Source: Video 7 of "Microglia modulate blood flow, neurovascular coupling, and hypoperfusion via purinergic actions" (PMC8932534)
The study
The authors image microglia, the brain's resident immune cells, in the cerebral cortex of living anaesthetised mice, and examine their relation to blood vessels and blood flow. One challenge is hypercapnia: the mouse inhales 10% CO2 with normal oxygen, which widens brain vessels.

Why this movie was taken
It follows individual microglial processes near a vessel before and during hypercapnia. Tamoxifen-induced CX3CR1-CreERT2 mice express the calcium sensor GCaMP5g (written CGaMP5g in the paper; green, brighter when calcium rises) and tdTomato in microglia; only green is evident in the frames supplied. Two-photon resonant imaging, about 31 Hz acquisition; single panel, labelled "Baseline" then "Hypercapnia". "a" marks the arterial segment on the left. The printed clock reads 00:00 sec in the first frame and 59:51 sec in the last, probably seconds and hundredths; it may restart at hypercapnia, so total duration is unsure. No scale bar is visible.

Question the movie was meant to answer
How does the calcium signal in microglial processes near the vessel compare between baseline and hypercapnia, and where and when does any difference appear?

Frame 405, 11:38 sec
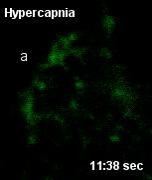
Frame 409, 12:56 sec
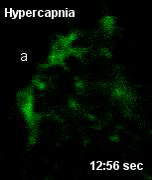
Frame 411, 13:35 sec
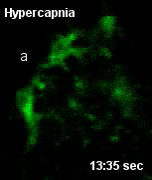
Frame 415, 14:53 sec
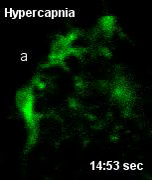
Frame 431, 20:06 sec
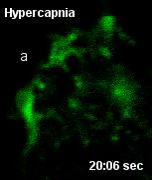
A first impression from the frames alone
A single delayed, coordinated calcium-like burst recruits most of the arbor late in hypercapnia. Seen: baseline and the first ~70 s under the hypercapnia label (if the clock reads seconds) show only piecemeal change. Nearly all pieces then brighten within about a second and fade while the CO2 label stays on, with no repeat by the end. The burst starts from one of the dimmest states of the recording, so it is not a peak of a gradual trend. Inference: this looks like an event with a threshold, not calcium that tracks CO2. Sustained CO2 might load a slow signal (acidity, purines from vascular cells or astrocytes, wall stretch) until one regenerative release. With one event in one arbor, chance and brief tissue movement remain possible.

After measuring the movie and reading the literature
One brief arbor-wide flash late in CO2 breathing
In this one movie, about 71 seconds into CO2 breathing, 11 of 12 measured pieces of the branches of brain immune cells beside an artery brighten together once, probably for three to four seconds before the movie's averaging stretched it; the paper already prints this flash as its example calcium response, and neither a threshold nor a contribution from tissue movement can be tested here.

First, what is missing: no tdTomato channel, no raw 31 Hz data, no sham gas and no second event are available. Cause and threshold are therefore untested, and everything below concerns one event in one field.

The flash is real in the pixels. Green signal declines slowly until frame 403, then 11 of 12 hand-placed regions rise by 4 to 36 times their largest other step: upper branch 24 to 101, artery strand 23 to 134, tip 27 to 106, diffuse patch 20 to 56. The distant spot hardly changes, though it has a small late step, and some dark areas rise slightly. The label changes at 60 s, so the flash starts about 71 s into hypercapnia.

Its displayed duration is probably misleading. Quiet-period noise dips at lags of 20-28 frames in 3 of 3 stretches, and a 24-frame running average fits best in 6 of 6 regions. Against this, a coarser noise test did not show the dip, and a longer event averaged over 12 frames fits almost as well in two regions. I hold the short version, 3-4 s, at about 80%. The apparent spread from upper branch to tail, about 1 s, is only one codec step.

A true calcium rise is the best reading, about 55%: none of 6 landmarks dims, 5 of 6 stay in place, the scene is the same afterwards (r=0.92), and regions decay differently. Axial movement, alone or mixed in, is close behind, about 37%: the event is box-like, several pieces end together, one landmark moves about 6 px, and structures unseen just before appear (r=0.71). In the same reporter, transients last about 25 s and synchronous waves often came with brain motion.

The first reader's threshold is not testable. One event in 119 s of CO2 and none in 60 s of baseline is also what chance could give. The field mean was not rising beforehand, but one central spot was.

The source paper already prints the event: the 140 s panel of Fig. 5c is this flash, beside a plot of more pulses per minute under CO2, and the text reports pulses within 1-2 min. What is left is a detail: near arbor-wide, single and probably brief, where the Discussion stresses autonomous processes. Synchronous microglial calcium is known after inflammation or seizures. The deciding check is the raw recording's red channel: red brightening at frames 404-415 would mean movement.

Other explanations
1. Brief axial movement (gasp, twitch, vessel jump), alone or mixed with calcium: about 37%. For: box-like course, near-joint ending, newly visible structures, r=0.71; the field moves under CO2 in Video 6 and by about 2.5 px here from baseline to late hypercapnia; synchronous waves often coincided with brain motion in PMC4424843. Against: none of 6 landmarks dims, different decays, no comparable brightness jump in Video 6. Untestable without tdTomato.
2. Gain or light change: about 3%. For: small rises in dark areas. Against: distant spot and bottom strip hardly change; regional differences.
3. Mostly codec or display: under 5%. The codec does shape edges: tip cut at y=16 (24 to 114 in one row) and artery bulge stepped at x=16, both 16-px block borders, so the bulge outline is not anatomy.
Within the calcium reading: (a) a spontaneous transient unrelated to CO2 cannot be excluded; (b) a longer, roughly 8 s event averaged over 12 frames remains possible, about 20%.

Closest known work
Nearest: PMC8932534 (source, opened): prints the event (Fig. 5c, 140 s) and reports more pulses under CO2. Left over: only that 11 of 12 regions rise together, once, and probably for 3-4 s.
PMC4424843 (opened, passages): same GCaMP5G-tdTomato reporter; synchronous microglial waves across the field after LPS with injury or bicuculline, never in LPS-untreated spontaneous recordings, often with brain motion and sometimes capillary expansion. Same: joint rise. Differs: inflamed tissue, about 25 s transients, no CO2.
PMC7402678 (opened, passages): calcium mostly per-process; spreading whole-cell waves, minutes long, after kainate seizures.
PMC12772526 (opened, passages): events mostly localised in awake healthy mice; contrast case.
PMC12216979 (opened, passages): microglia and capillary tone; no matching calcium event in the passages searched.
PMC11369082 (abstract in search only, not opened): CO2 challenge with vessel calcium and pH.

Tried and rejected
Red and blue: they only follow the green and carry no usable tdTomato. Return to the starting focal plane: event matches early baseline (r about 0.5) less than the preceding frames (0.71), so a simple return is not supported; another plane is not excluded. Lateral jump: at most about 1 px. Brief jumps in Video 6: no brightness transient found; weak test, because its frame differences are themselves correlated over about 15 frames. Block-level test for the running average: did not show it. Trace symmetry alone: cannot tell a 24-frame average of a short event from a 12-frame average of a longer one. Literature: 8 searches, titles and abstracts only; no CO2-triggered synchronous microglial burst found outside the source.

